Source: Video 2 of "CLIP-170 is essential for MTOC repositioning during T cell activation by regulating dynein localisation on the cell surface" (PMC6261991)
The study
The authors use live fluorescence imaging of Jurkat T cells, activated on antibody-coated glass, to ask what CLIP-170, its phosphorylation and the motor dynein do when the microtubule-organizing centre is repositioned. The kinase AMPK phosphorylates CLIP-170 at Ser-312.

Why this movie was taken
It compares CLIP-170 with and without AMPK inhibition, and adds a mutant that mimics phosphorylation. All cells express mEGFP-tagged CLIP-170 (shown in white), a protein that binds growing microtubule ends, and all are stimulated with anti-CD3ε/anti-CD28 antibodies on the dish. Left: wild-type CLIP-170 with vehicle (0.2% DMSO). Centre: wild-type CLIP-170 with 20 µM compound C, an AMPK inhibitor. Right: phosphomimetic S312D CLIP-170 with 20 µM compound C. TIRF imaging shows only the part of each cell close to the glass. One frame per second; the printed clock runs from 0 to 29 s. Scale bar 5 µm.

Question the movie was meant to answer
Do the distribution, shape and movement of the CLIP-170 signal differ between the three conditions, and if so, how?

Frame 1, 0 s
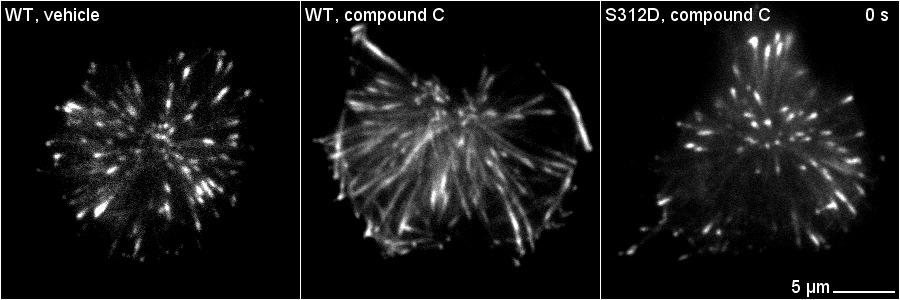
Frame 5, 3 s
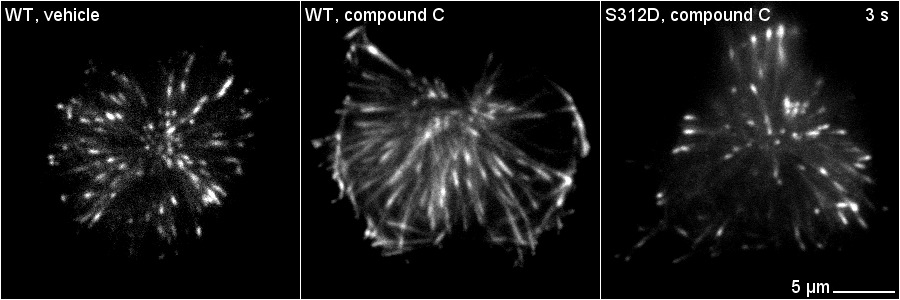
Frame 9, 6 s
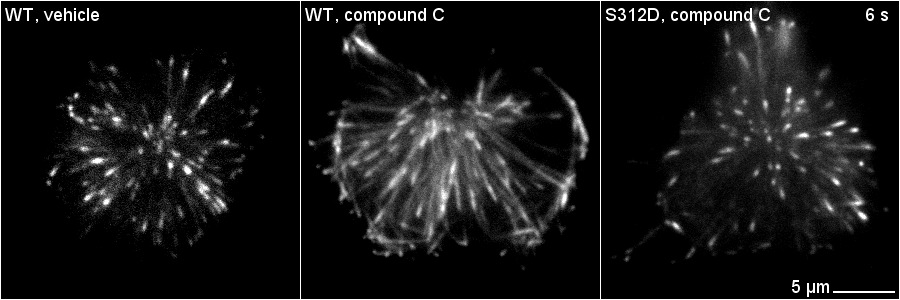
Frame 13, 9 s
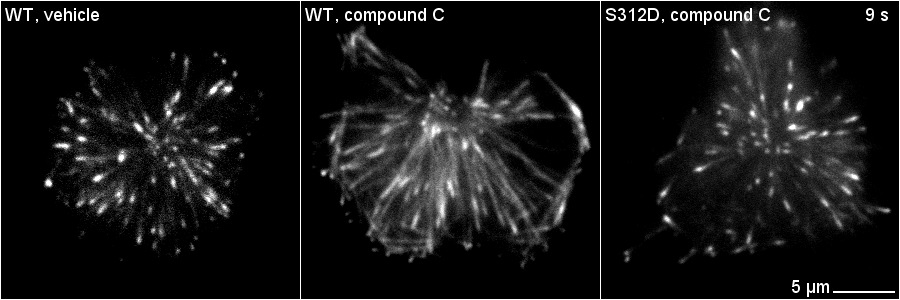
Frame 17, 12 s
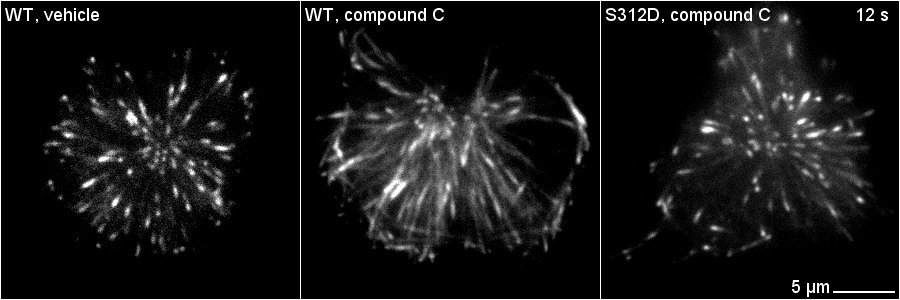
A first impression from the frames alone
Coating may be a separate, nearly stationary lattice population rather than a long tail left by every growing tip. Seen: moving tips stay distinct from the coat, short compact patches persist near the centre, and long coated lines dominate the outer region. The earlier measurements point the same way. Signal 1 µm behind a moving tip rises only modestly (31% against 20% in vehicle), yet about 58% of trackable patches hardly move and most lie in the outer region. Inference: slow release behind tips may not be the whole effect. CLIP-170 may also bind older, bundled or stabilised outer lattice directly, so loss of phosphorylation would open a second binding mode. Crowded neighbouring filaments could also inflate the apparent tail.

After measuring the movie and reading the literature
CLIP-170 coat in one drug-treated cell: slow-fading trail
In the single AMPK-inhibited cell filmed, growing microtubule tips leave a CLIP-170 trail that fades over several seconds, so a separate stationary coat is not needed to explain the lines, but the trail is not shown to depend on the drug or on phosphorylation and part of the coat stays unexplained.

First, what could not be tested: there is one compound C cell on film, with no tubulin label, no bleaching and unknown expression. Two results also count against a general claim. In Fig. 2a, 2 of 2 compound C cells with labelled microtubules show mainly short CLIP-170 comets and only faint filaments, and the second compound C cell of Fig. S6b is less coated. Coated filaments also appear without the drug, clearly in 4 of 6 cells of Movies 1 and 3.

The first reader proposed that the lines are a separate, nearly stationary pool on old lattice. Lines and moving tips do coexist, and fine structure lasts longer here than in vehicle or S312D. The supporting number fails: with duplicated frames removed, 38 of 186 tracks (20%) are slow and 107 (58%) clearly move. Slow patches lie mostly near the edge in 6 of 6 cells. The bright margin arc carries moving tips.

I then asked what a tip leaves behind, using points that were dim beforehand and subtracting matched points without a tip. In the compound C cell (32 tracks) the excess was 53 grey levels at 3 s, 38 at 5 s and 28 at 8 s, and not distinguishable from zero at 12 s; vehicle (78 tracks) and S312D (61) had none at 5 s. Per track, 23 of 29 were still above zero at 5 s, against 26 of 67 and 22 of 55. So tips do leave a fading trail in this cell.

Specificity is weaker. With a looser definition of dim, untreated unstimulated wild type keeps 15 at 5 s (57 of 75 tracks) against 34 in compound C, and Movie 3 cells keep 9-23. The phosphodeficient mutant gives 3 in one cell and 23 in another. A mirrored pre-tip control also changes, and S312D has a small lasting asymmetry. Hence the trail is seen; its dependence on AMPK or Ser-312 is inference.

Nor is the trail the whole signal. Before tips arrive the cell is already brighter than vehicle (73 against 44), and signal ahead of tips is 0.45 of tip. Crowding, expression level or some direct lattice binding could supply this; the movie cannot separate them.

The paper already reports slightly longer, slower comets with compound C, cancelled by S312D. The trail is a kinetic view of that result in one cell. Several compound C cells with a microtubule label, matched expression and bleaching of old lattice would decide the rest.

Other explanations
Contributions can add. 1. Separate binding to old or bundled lattice (first reader): about 15% as main account, 35% as a minor pool. For: pre-tip standing signal and inner stationary streaks. Against: most structure decorrelates within 25 s, trails fade after tips, 58% figure fails; in 2 of 2 compound C cells with a MAP4 co-label (Fig. 2a, epifluorescence) bright CLIP-170 is mostly short comets, with only faint filament signal on the MAP4 network; detyrosination is reported to abolish CLIP-170 binding (PMC3303835, abstract).
2. Expression level, no drug effect: about 40% as source of the standing coat. For: second CC cell in Fig. S6b is less coated, Fig. 2a cells are comet-like, untreated cells can be coated, overexpression gives patches and bundles (PMC8664194). Not measured here.
3. Crowding alone: about 20% as sole cause; signal ahead of tips is 0.45 of tip. Against: excess on dim ground.
4. Flatter cell, TIRF geometry or display scaling: about 15% as sole cause; does not predict fading timed to tips.
5. Slower growth alone: rejected in this cell for selected moving tips, 0.255 against 0.274 µm/s; the all-track median does differ (0.169 against 0.246).

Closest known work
PMC6261991 (source, opened) is the nearest: longer, slower comets with compound C, cancelled by S312D. Left as new: only the several-second fading time in one cell and the split from standing signal.
PMC8664194 (opened, passages): GFP-CLIP-170 marks ends at low level, patches and bundles at high level. Differs: no AMPK, no decay.
PMC3303835 (opened, abstract passage only): tubulin detyrosination abolishes CLIP-170 binding; argues against old detyrosinated lattice.
PMC9062740 (opened, no match for phosphoryl/lattice/AMPK): not a test.
Leads from memory, unread: the AMPK/CLIP-170 study cited as ref. 36 (probably closest), GFP-CLIP-170 turnover at plus ends, JNK/CLIP-170 rescue. Ten searches did not return them; two guessed ids were not open. Absence from print is therefore not shown.

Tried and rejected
58% slow patches: not reproduced; 58% is the moving share in my tracking. Edge-hugging slow patches as drug-specific: rejected, 6 of 6 cells. Lasting step in coat after a tip: none in CC, 0.03 [-0.09,0.13] of peak above background. Biexponential fits without a null: dropped, controls hit the 200 s bound. Fixed-pixel paired drop: mirrored control also changes. Trail as absent from all controls: withdrawn after the wider cut-off and Movie 3. Coat as general in compound C: not supported by Fig. 2a or S6b. Bleaching: CC mean 28.9 to 28.5, not a cause.

